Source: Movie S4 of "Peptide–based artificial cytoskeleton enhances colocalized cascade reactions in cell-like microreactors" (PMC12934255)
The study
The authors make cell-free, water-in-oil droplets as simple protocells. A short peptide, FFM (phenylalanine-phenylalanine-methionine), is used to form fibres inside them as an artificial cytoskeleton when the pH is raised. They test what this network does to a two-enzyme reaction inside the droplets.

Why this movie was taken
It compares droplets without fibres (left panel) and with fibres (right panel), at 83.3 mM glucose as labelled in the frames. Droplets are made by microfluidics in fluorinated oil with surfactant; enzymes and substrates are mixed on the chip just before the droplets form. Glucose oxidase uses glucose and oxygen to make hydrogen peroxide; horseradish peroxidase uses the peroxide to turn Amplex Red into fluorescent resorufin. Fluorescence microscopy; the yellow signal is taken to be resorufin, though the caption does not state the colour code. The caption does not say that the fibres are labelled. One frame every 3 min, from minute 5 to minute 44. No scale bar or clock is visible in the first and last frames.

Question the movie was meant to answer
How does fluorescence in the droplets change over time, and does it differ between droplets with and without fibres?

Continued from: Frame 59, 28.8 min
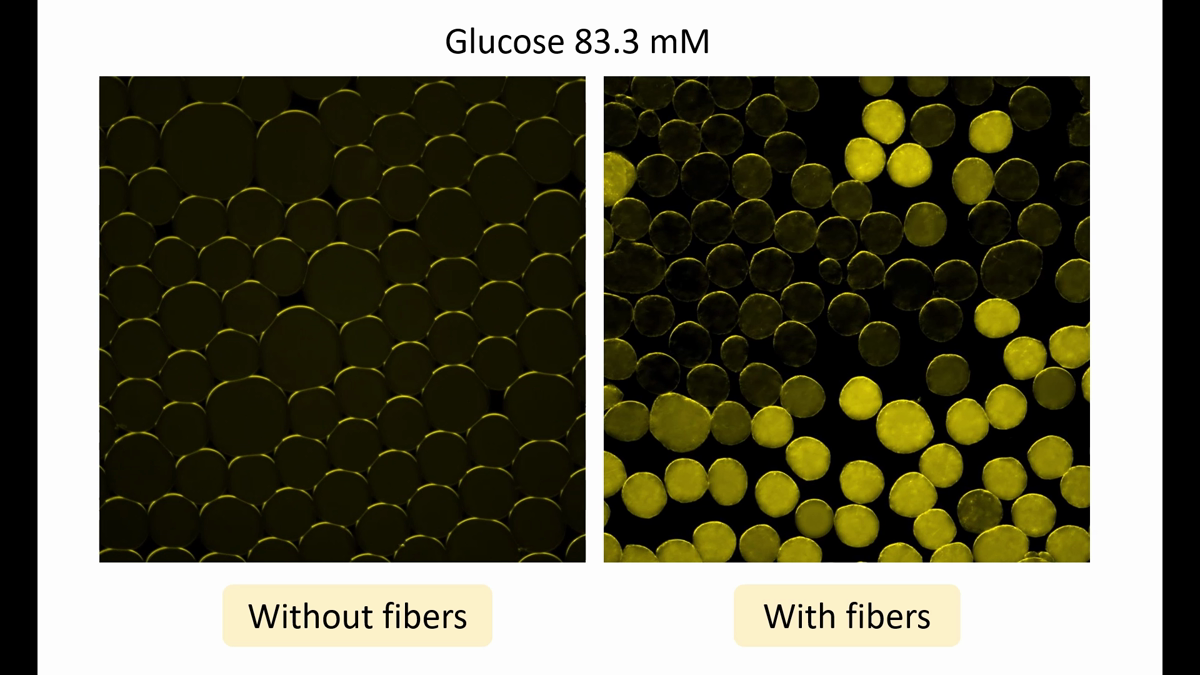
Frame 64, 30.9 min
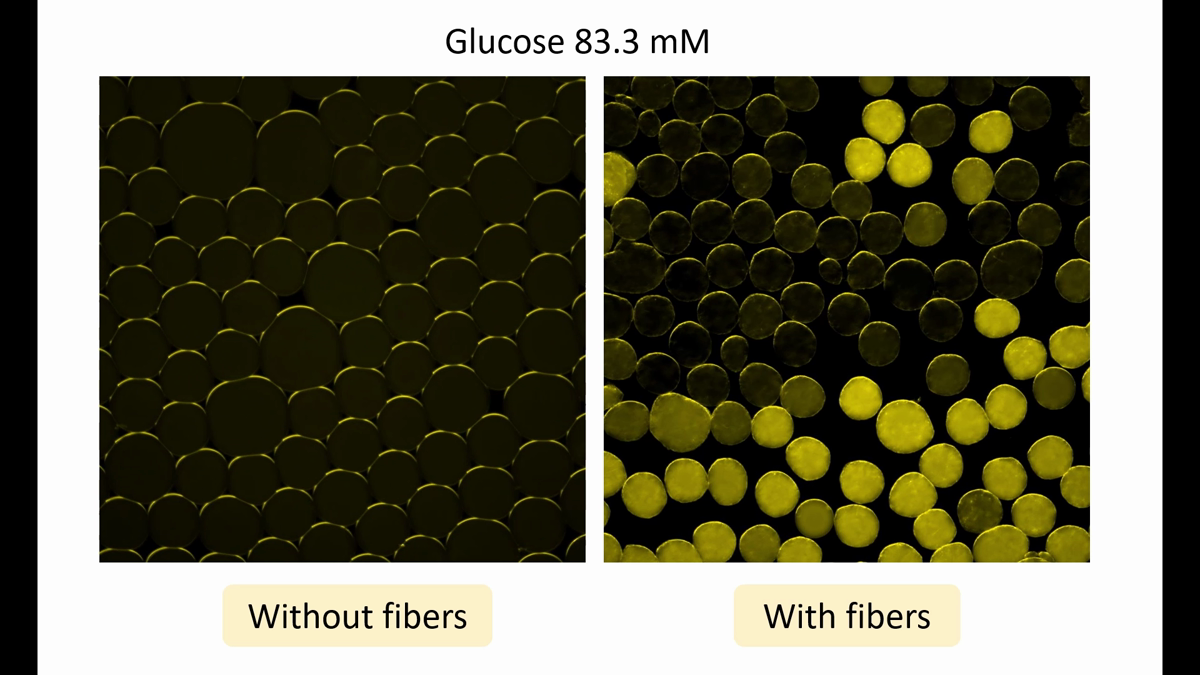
Neither population visibly changes over this interval. The bright, intermediate and dark fibre-containing droplets all keep their signal, and the fibre-free droplets hold their packing. This is probably one acquisition still on screen, so it is no evidence that the relay has paused.

The held image shows how unequal the plateaus are. Droplets at the outer edge of the cluster, and the distant trio, hold more resorufin signal than many members deeper in the cluster. The deeper droplets have lost almost nothing since their rise ended, so they stopped at a lower level rather than falling from a higher one. Less Amplex Red, peroxidase that failed earlier, or weaker illumination near the corner could explain it.

One mottled droplet, the early bright exception, remains much dimmer than the bright droplets around it. If resorufin crossed the oil quickly, it should even out between them, so the spread more likely reflects local synthesis, perhaps triggered by a smaller shared molecule such as peroxide.

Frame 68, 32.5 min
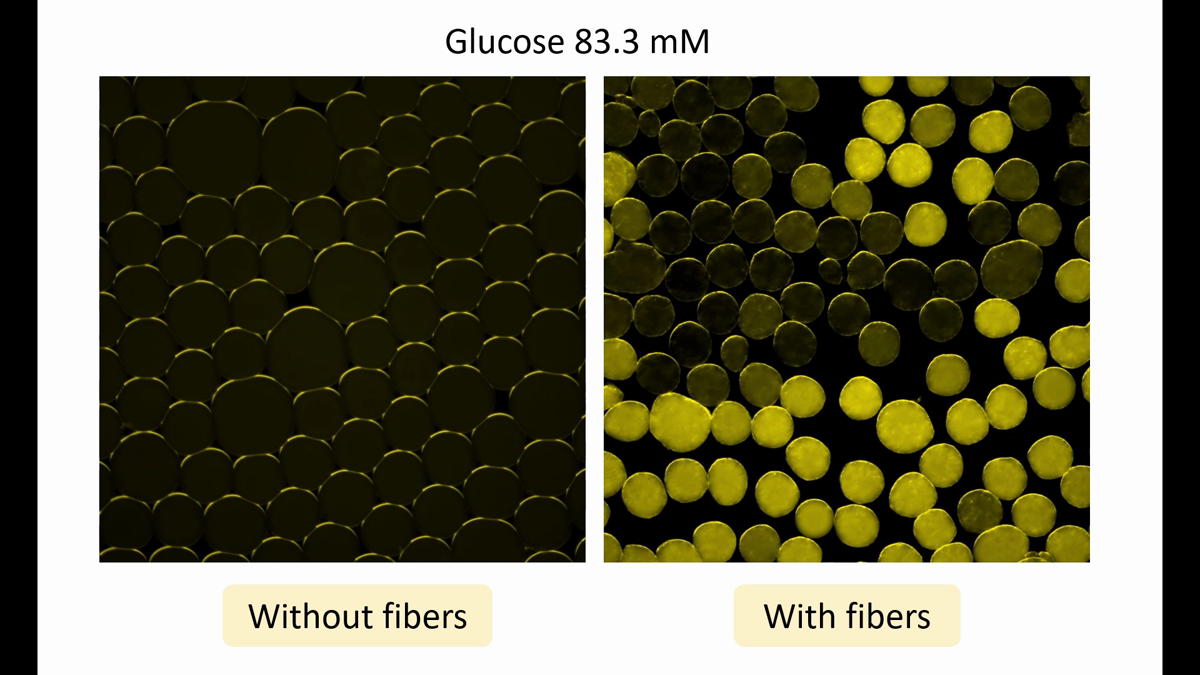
The fibre-containing droplets keep switching on in a relay, in one sampled step. At the cluster's margin, intermediate droplets, including the large one, reach strong signal, while fainter droplets just behind become weak to moderate and those farther out stay nearly dark. A droplet below the distant trio also brightens strongly, and a dim neighbour rises to moderate. Beside the bright exception at the opposite edge, resorufin now builds up in some nearby droplets, though others stay dark, which weakens the earlier argument that this droplet had no influence.

A smooth, dim droplet inside the cluster has nearly caught up, so it was simply late.

Still-faint droplets typically double their signal in this step, so gain grows with the product already present, if the display is roughly linear. That hints at self-amplification. Illuminated resorufin can drive further Amplex Red oxidation autocatalytically, and acid slows it [PMC7954804], so traces from neighbours might seed a droplet and the fibre preparation's higher pH might help. However, fibre-free droplets already hold faint signal yet stay evenly dim, so this cannot be the whole explanation.

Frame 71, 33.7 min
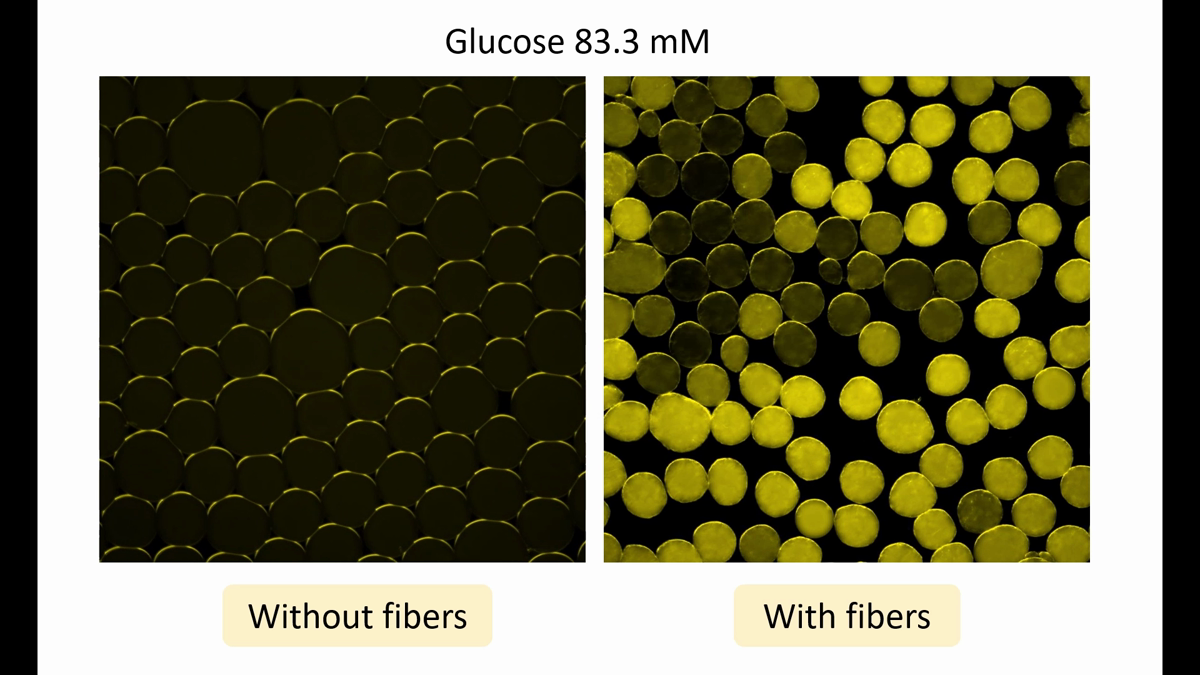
The fibre-containing droplets take another collective step, with resorufin rising where the reaction was already under way. At both fronts, the cluster's margin and the distant group, moderate droplets become strongly bright. Fainter ones become moderate, including the very large droplet near the edge between the fronts, while near-dark ones gain little. Droplets still faint before this step more than double, and largely keep their rank, as expected if each follows a similar course of lag, steep rise and plateau, started at different times. Several that light up are separated by oil, so direct contact is not required for any signal between neighbours.

The newcomers beside the distant trio match or overtake it, and the trio itself holds steady. Signal thus rises in new droplets without a matching loss in old ones, which again favours local synthesis. Only a few of the earliest starters along the lower edge lose 2–3%. The long-dim mottled droplet stays dim but gains slightly.

Most laggards lie in the crowded region, so oxygen competition may contribute, although touching droplets elsewhere are bright. Fibre-free droplets shift slightly but remain evenly faint; their tight packing could therefore confound the comparison.

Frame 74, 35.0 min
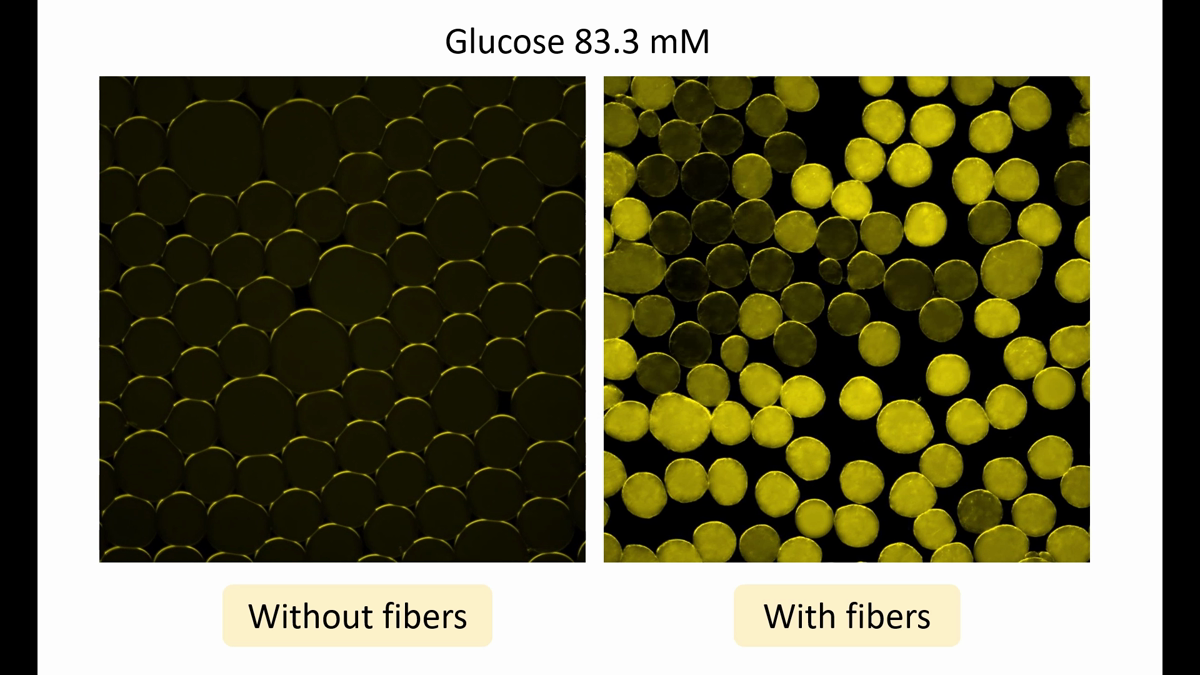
Neither population visibly changes over this interval: the fibre-containing droplets keep their ranking, and the fibre-free droplets stay evenly faint in the same packing. This is probably one acquisition still on screen, so it does not show that the relay has paused.

The held image shows that strong resorufin signal, once confined to a minority of fibre-containing droplets, now fills most of them, while none of the fibre-free droplets in view has switched on. Uneven loading may therefore set when a droplet lights up, but it explains the difference between populations less well than it did earlier. The fibres, or something that came with their preparation such as the higher pH, are likelier causes.

Within the crowded region, nearly dark droplets sit right beside bright ones, so the dye itself does not even out quickly between neighbours. One laggard sits alone in open oil near bright droplets, which weakens oxygen competition from crowding as the sole cause of delay. Two dim droplets in the lower area are different: both were bright from the start, so they are spent rather than late.

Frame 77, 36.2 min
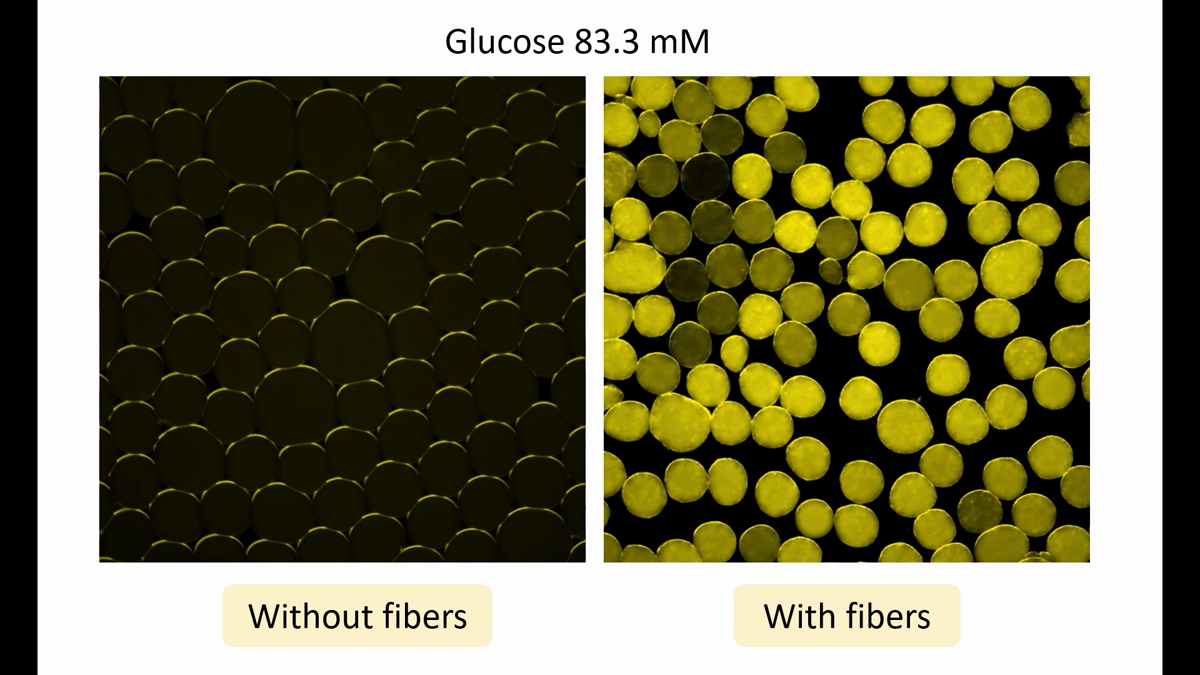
The late fibre-containing droplets are now catching up, and the steep part of the reaction has reached the crowded region. Droplets with moderate resorufin signal become fully bright, dim ones become moderate (including a large, smooth droplet between the fronts), and the darkest gain little. The same staggered course thus continues, and most laggards were delayed rather than lacking active enzyme. One nearly black droplet barely changes although it lies beside a bright one, so being close to a producer does not quickly trigger a droplet or fill it with dye.

The newest bright droplets now outshine many earlier ones, several of which dim by a few per cent. This supports a plateau followed by slow loss, through over-oxidation, leakage or bleaching. Of the two dim droplets in the lower area, both bright at the start, the smooth one keeps fading and has lost about a third of its first signal, so it is past its peak. The mottled one gains slightly, perhaps by receiving dye or stray light from its bright neighbours.

Fibre-free droplets drift together but remain evenly faint.

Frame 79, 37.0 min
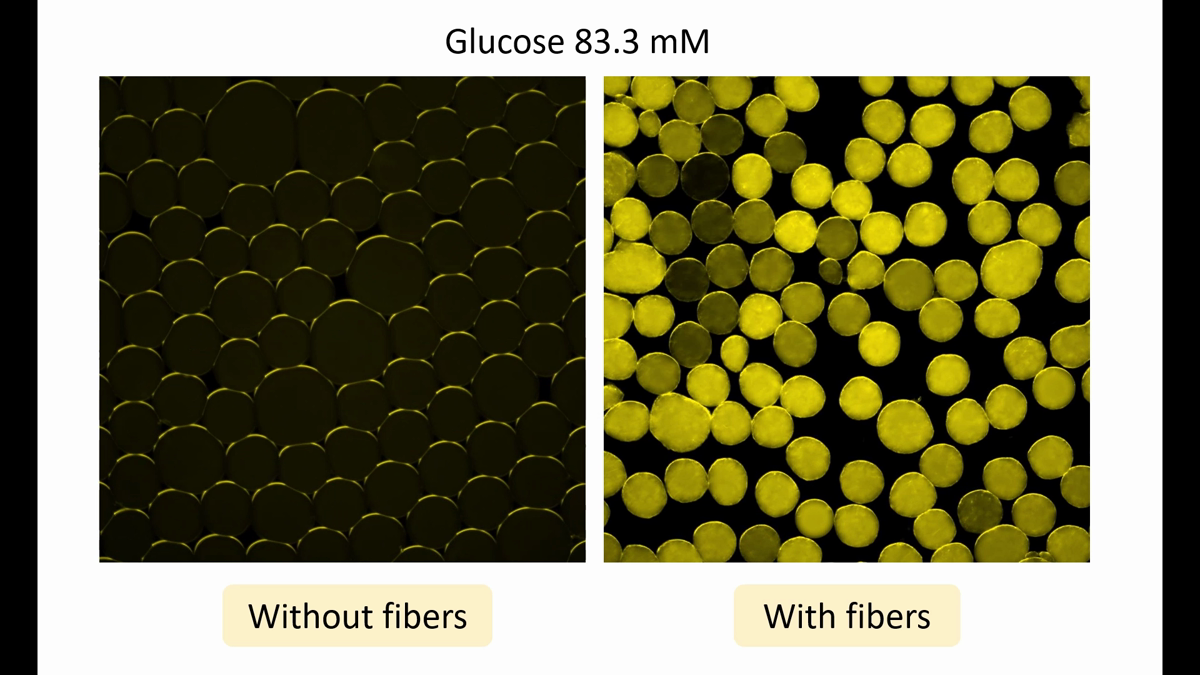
Neither population visibly changes over this interval: the fibre-containing droplets keep their ranking of resorufin signal, and the fibre-free droplets stay evenly faint in the same packing. This is probably one acquisition still on screen, so it does not show that the relay has paused.

The held image gives hints about the fibres themselves. Surface tension should round a droplet sitting in open oil, yet several fibre-containing ones are egg-shaped or angular with a mottled interior, as a stiff internal network might produce. A few others, including the large moderate droplet between the two fronts and a bright one near the lower edge, are round and smooth inside. If that smoothness means little or very fine fibre, a coarse network is not required for strong product signal, which leaves room for the higher pH or dissolved peptide to contribute. The fibres are not known to be labelled, so this remains a guess.

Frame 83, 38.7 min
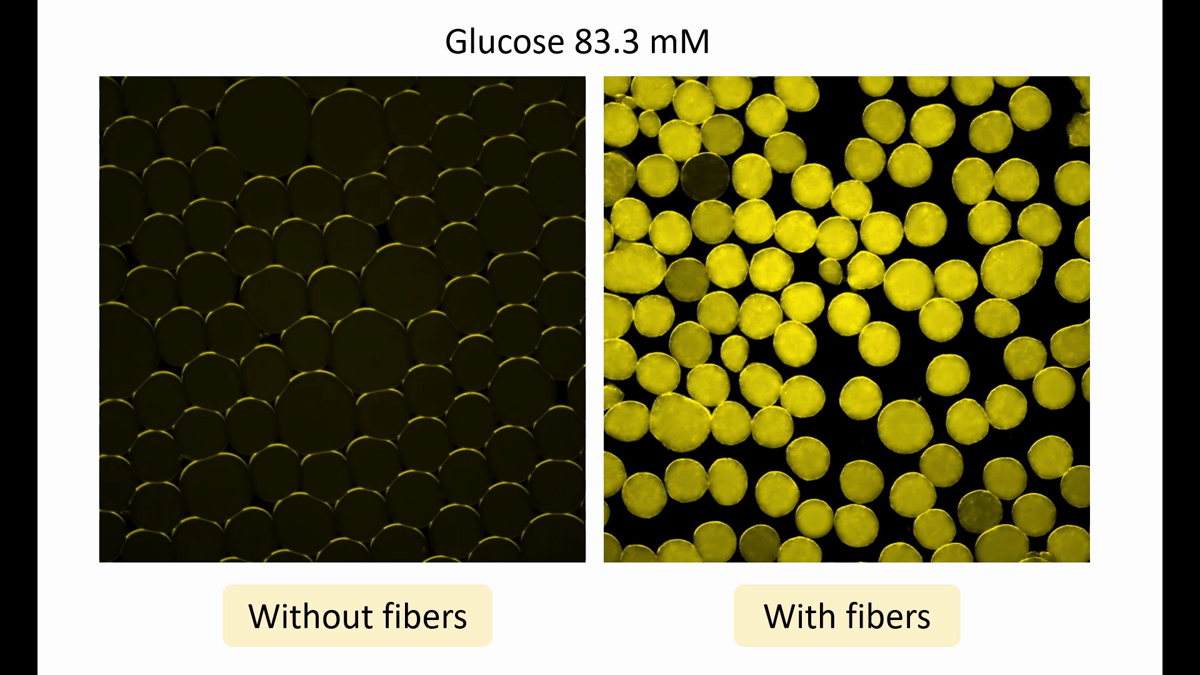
The fibre-containing population is nearing completion, as almost all remaining laggards make their steep rise in one sampled step. In the crowded region, moderate droplets reach full resorufin signal and most of the darkest become moderate or bright. The large smooth droplet between the fronts also becomes as bright as its neighbours, so it was late rather than limited by lacking coarse fibre, if its smoothness means that at all. The late starters end brighter than the early ones ever were, so a single shared Amplex Red limit is not supported; evaporation, dye received from neighbours or brighter illumination near the centre could add to their level.

One nearly black droplet is still far behind although bright ones now surround it, yet its faint signal has doubled. Neighbours have therefore not simply filled it with dye, and it is probably at the start of its own rise, with a longer lag or less active enzyme.

Several earlier bright droplets dim slightly. Of the two dim ones in the lower area, the smooth one fades further and the mottled one holds, consistent with slow loss after an early peak. Fibre-free droplets shift but remain evenly faint.

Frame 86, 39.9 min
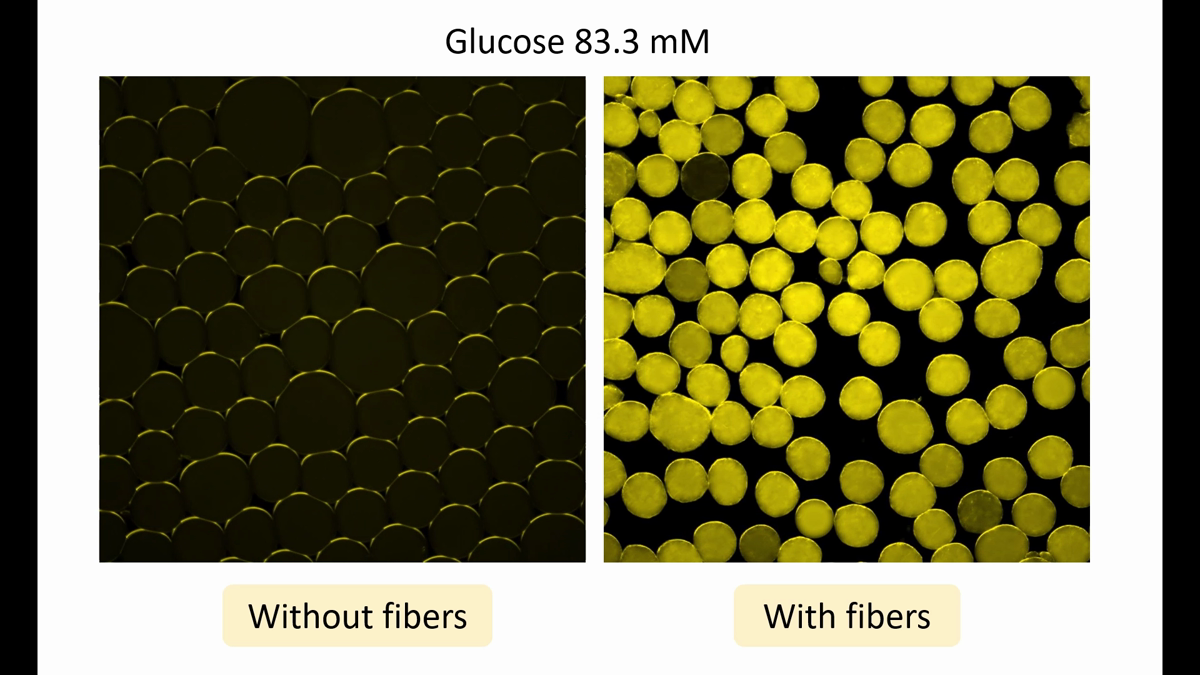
Neither population visibly changes over this interval: the nearly black fibre-containing droplet, the few moderate ones around it and the many bright ones keep their signal, and the fibre-free droplets stay evenly faint in the same packing. This is probably one acquisition still on screen, so it does not show that the reaction has finished.

The held image shows a clear ordering. Droplets of the early cluster, around the long-dim mottled one, hold less resorufin signal than the later droplets toward the centre and the crowded region. Slow loss, through over-oxidation, leakage or bleaching, explains only part of this, because the early droplets levelled off lower in the first place. Uneven illumination could contribute, because starting time and position go together here; the fibre-free droplets show no comparably strong gradient, but their signal may be too faint to reveal one. Amplex Red depletion could still end the rise, but final brightness alone cannot prove it.

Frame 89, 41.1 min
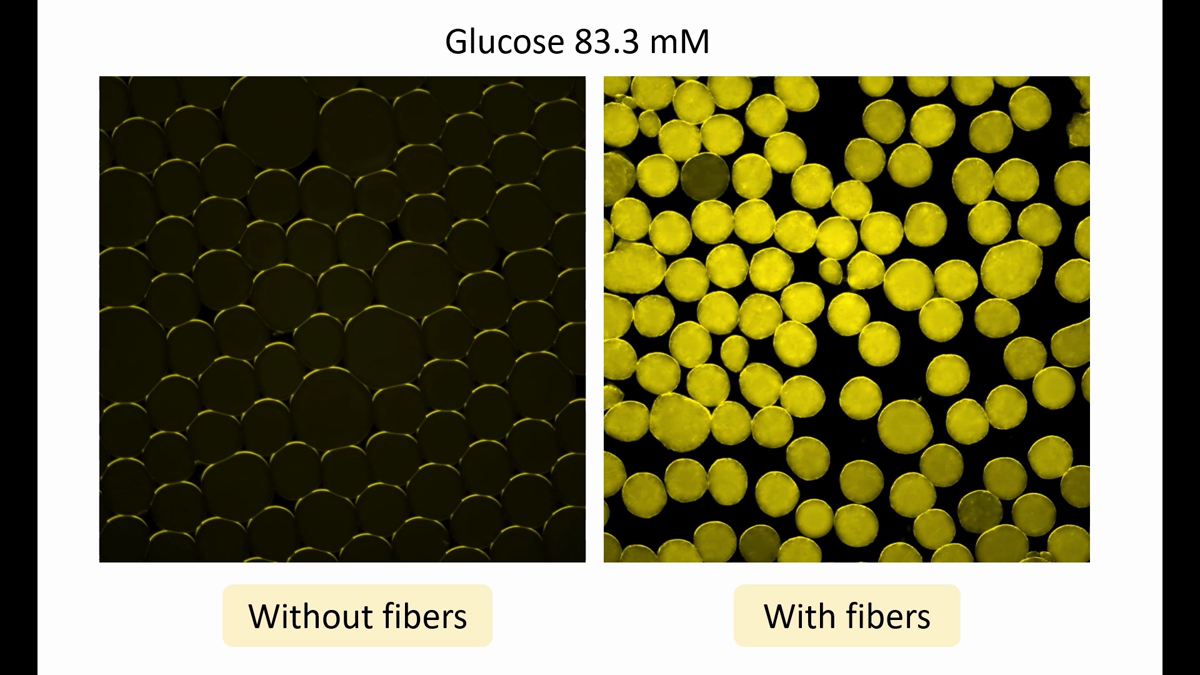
The last late fibre-containing droplets now start or complete their steep rise. The moderate ones in the crowded region, which held clearly less resorufin than their neighbours, match them after one sampled step. The nearly black droplet doubles its signal again and now looks weakly and evenly lit, so it does carry a working relay and has mainly been late. Slow dye entry from bright neighbours could add to its signal, and its evenness cannot exclude this, because small molecules mix quickly inside a droplet.

At the same time the early starters fade more widely: nearly half of all droplets lose signal, and about a fifth lose more than 5% in this one step, including the distant trio and the cluster. Production there has therefore ended or fallen behind loss by over-oxidation, leakage or bleaching. Late droplets hold or still gain under the same light, so a dimmer lamp is not the explanation.

The late rises show that both enzymes and their substrates, including oxygen, can still be available after about 40 min. Droplets seem to differ mainly in when they start, perhaps because a scavenger or inhibitor must first be used up.

Fibre-free droplets shift but stay evenly faint.

